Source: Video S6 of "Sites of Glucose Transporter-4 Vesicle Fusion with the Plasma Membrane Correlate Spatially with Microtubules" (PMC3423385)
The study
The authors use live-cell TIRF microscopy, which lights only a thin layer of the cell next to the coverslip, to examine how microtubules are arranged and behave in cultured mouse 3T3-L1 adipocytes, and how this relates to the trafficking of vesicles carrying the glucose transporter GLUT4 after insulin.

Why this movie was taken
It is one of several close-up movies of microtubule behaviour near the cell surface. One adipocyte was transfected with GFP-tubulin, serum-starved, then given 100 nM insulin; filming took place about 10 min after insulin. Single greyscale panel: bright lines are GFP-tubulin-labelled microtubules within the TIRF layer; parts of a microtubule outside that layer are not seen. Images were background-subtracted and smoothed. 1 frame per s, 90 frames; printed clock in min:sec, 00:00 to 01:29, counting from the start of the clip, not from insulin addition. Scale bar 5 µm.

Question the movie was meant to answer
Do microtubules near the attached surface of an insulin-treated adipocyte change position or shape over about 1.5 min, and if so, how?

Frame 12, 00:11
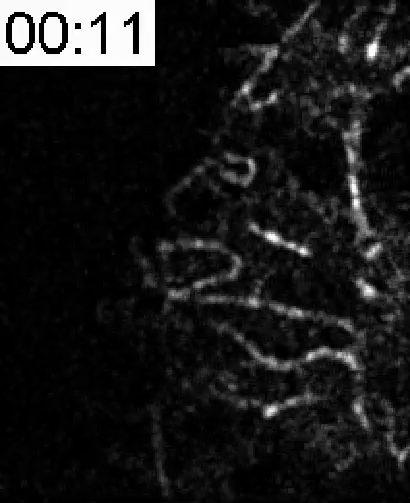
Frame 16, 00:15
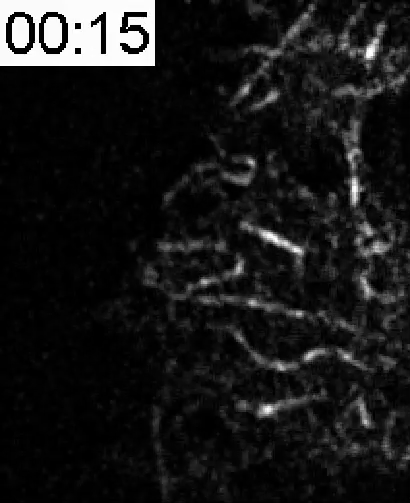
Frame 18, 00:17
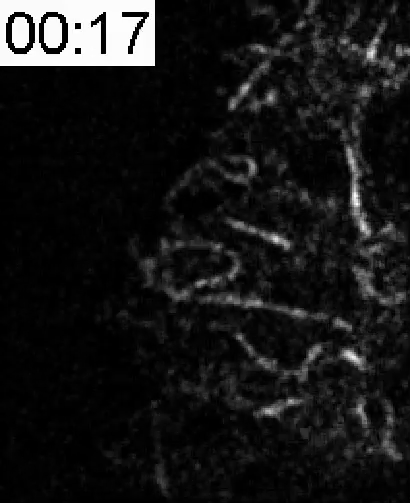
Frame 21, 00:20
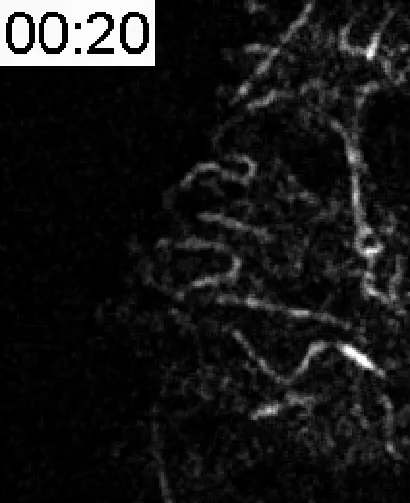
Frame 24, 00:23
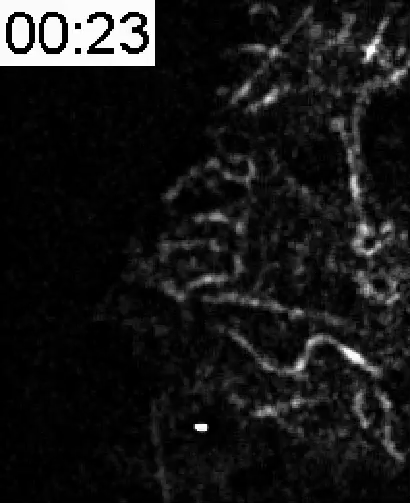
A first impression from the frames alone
Two short microtubules move toward the margin about a minute apart on near-parallel, offset paths. Seen: a short bright microtubule moves marginward along its own axis, mainly at 00:15-00:21. A second emerges from the inner network and moves the same way, mainly at 01:13-01:17, then shifts again after 01:26. Both are roughly 2-3 µm long, move at about 0.4-0.5 µm/s and have similar orientation. By eye the second path is offset from the first by roughly 1 µm, so it is not the same track. Established: surface-anchored motors can glide microtubules, and the direction reports filament polarity. Inference: the repeated heading, speed and length could mean that this strip of cortex carries oriented or anchored motors, or a hidden parallel bundle, that repeatedly exports short microtubules of one polarity. The notes treat the two events separately. Two events could share a heading by chance.

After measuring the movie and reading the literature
Two microtubule pieces glide the same way
In one insulin-treated fat cell, two short microtubule pieces appeared to slide toward the cell edge about a minute apart along neighbouring, roughly parallel paths; the paper already reports this kind of gliding, and two events cannot show that the cell surface there sends microtubules one way.

What is missing comes first. Claiming an oriented strip of cortex needs marked lattices, filament polarity, motor inhibition and many events; none is available. The one substitute that could be run went against the reading: irregularities in brightness did not travel with the segments. Mean correlation in the moving frame was -0.18 and -0.08, against 0.30 and 0.13 in the fixed frame. Brightness here depends strongly on depth, and I had no control with a known moving pattern, so this weakens gliding without refuting it.

The movements themselves are there, 2 of 2, in one cell. A straight microtubule segment lies almost still for the first 14 s. Between frames 16 and 22 it shifts about 2.6 µm toward the margin at about 0.43 µm/s, both ends advancing. It then lies curved and dim near the edge and disappears by about frame 35. A second segment creeps and turns in the inner cluster from about frame 60-66, earlier than first noted. It runs at about 0.48 µm/s in frames 74-78, crawls for ten seconds, then moves at about 0.28 µm/s in frames 88-90. The axes differ by about 8-10°, nearly nothing at the end, and the paths lie 0.8-1.2 µm apart. Neighbours stay put.

Motor-driven gliding of two separate segments remains the likeliest reading. A longer filament moving through the thin illuminated layer is a serious rival: visible length varied (1.6-3.1 µm in the first event, 2.5 to 1.8 µm in the second) and signal fell during movement. Well-defined ends and stop-start motion favour gliding.

The shared heading is weak evidence. The pair was selected for looking alike, only one of the two is seen leaving the network, and local filaments appear by eye to lie broadly inward-to-margin. A third filament, at upper right, runs some 60-70° away in frames 40-46 (by eye). It lies outside the strip, so it argues against a cell-wide heading only. The other movies are too slow, too small or only screened.

The source paper presents this movie as its example of gliding and suggests a kinesin; the passages read give no speeds, headings or pairing, and the two figures opened do not show this cell. Directed axial transport of microtubule segments is known in LLC-PK1 cells, and cortical dynein gliding in fly nurse cells. What remains new is small: measurements of two like-directed movements in one cell.

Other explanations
1. Oriented anchored motors or a hidden parallel bundle repeatedly sending out same-polarity microtubules (about 10%). For: headings within about 10°, similar speed and length, 1 µm offset. Against: n = 2 in 1 cell, picked after the fact; only 1 of the 2 is seen leaving the network; a third movement goes elsewhere (by eye, outside the strip).
2. A longer filament whose contact zone travels through, or which snakes through, the thin TIRF layer (about 27%). For: texture stays nearer the fixed frame, signal and visible length vary; the paper's 3D data show a filament with large height changes. Against: well-defined ends, dark track left behind, event 2 restarts with similar length (1.99 to 1.95 µm, f86-90).
3. Treadmilling, growth with matching rear loss (about 2%): too fast and needs balance.
4. Drift, cell movement or splice (under 1%): neighbours stay put.
5. The same microtubule returning (small): event 1 is lost near the margin by f35, event 2 arises at the opposite side.

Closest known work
PMC3423385 (source, opened): same movie; reports gliding and infers a motor. Left as new: only the measured speeds and the pairing of two like-directed, offset glides in one cell.
PMC4790857 (opened, passages), nearest outside: LLC-PK1 cells, photobleach marks show mainly plus-end-directed transport of segments along their contour to transient pinning points (typically under 1 min); bias lost on dynein inhibition. Same: axial segment transport with a direction. Differs: cell type, lattice marks and motor tested, no paired glides.
PMC8896832 (opened, passages): Drosophila nurse cells, cortical dynein glides microtubules. Same: cortex-anchored motor gliding. Differs: germline, larger flow, motor demonstrated.
PMC4739764 (search listing only, not opened): kinesin-1 sliding and cortical dynein in Drosophila neurons.
Eight searches listed no other adipocyte paper on gliding; they cover titles and abstracts of open papers only.

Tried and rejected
First kymograph axes were misplaced and discarded; nearest-blob tracking jumped between objects; both replaced by path kymographs. Open-range texture correlation gave spurious large lags, replaced by moving-frame against fixed-frame tests with a mirrored control, which went against co-moving marks. Peak spacing in event 1 (4.79/5.51/6.10 at f14 to 3.81/4.36/4.87 at f18) had suggested co-movement but was not borne out. End tracking of the third filament failed. Drift and duplicates excluded; mean intensity falls from about 22 to 19, too little to explain the movements.

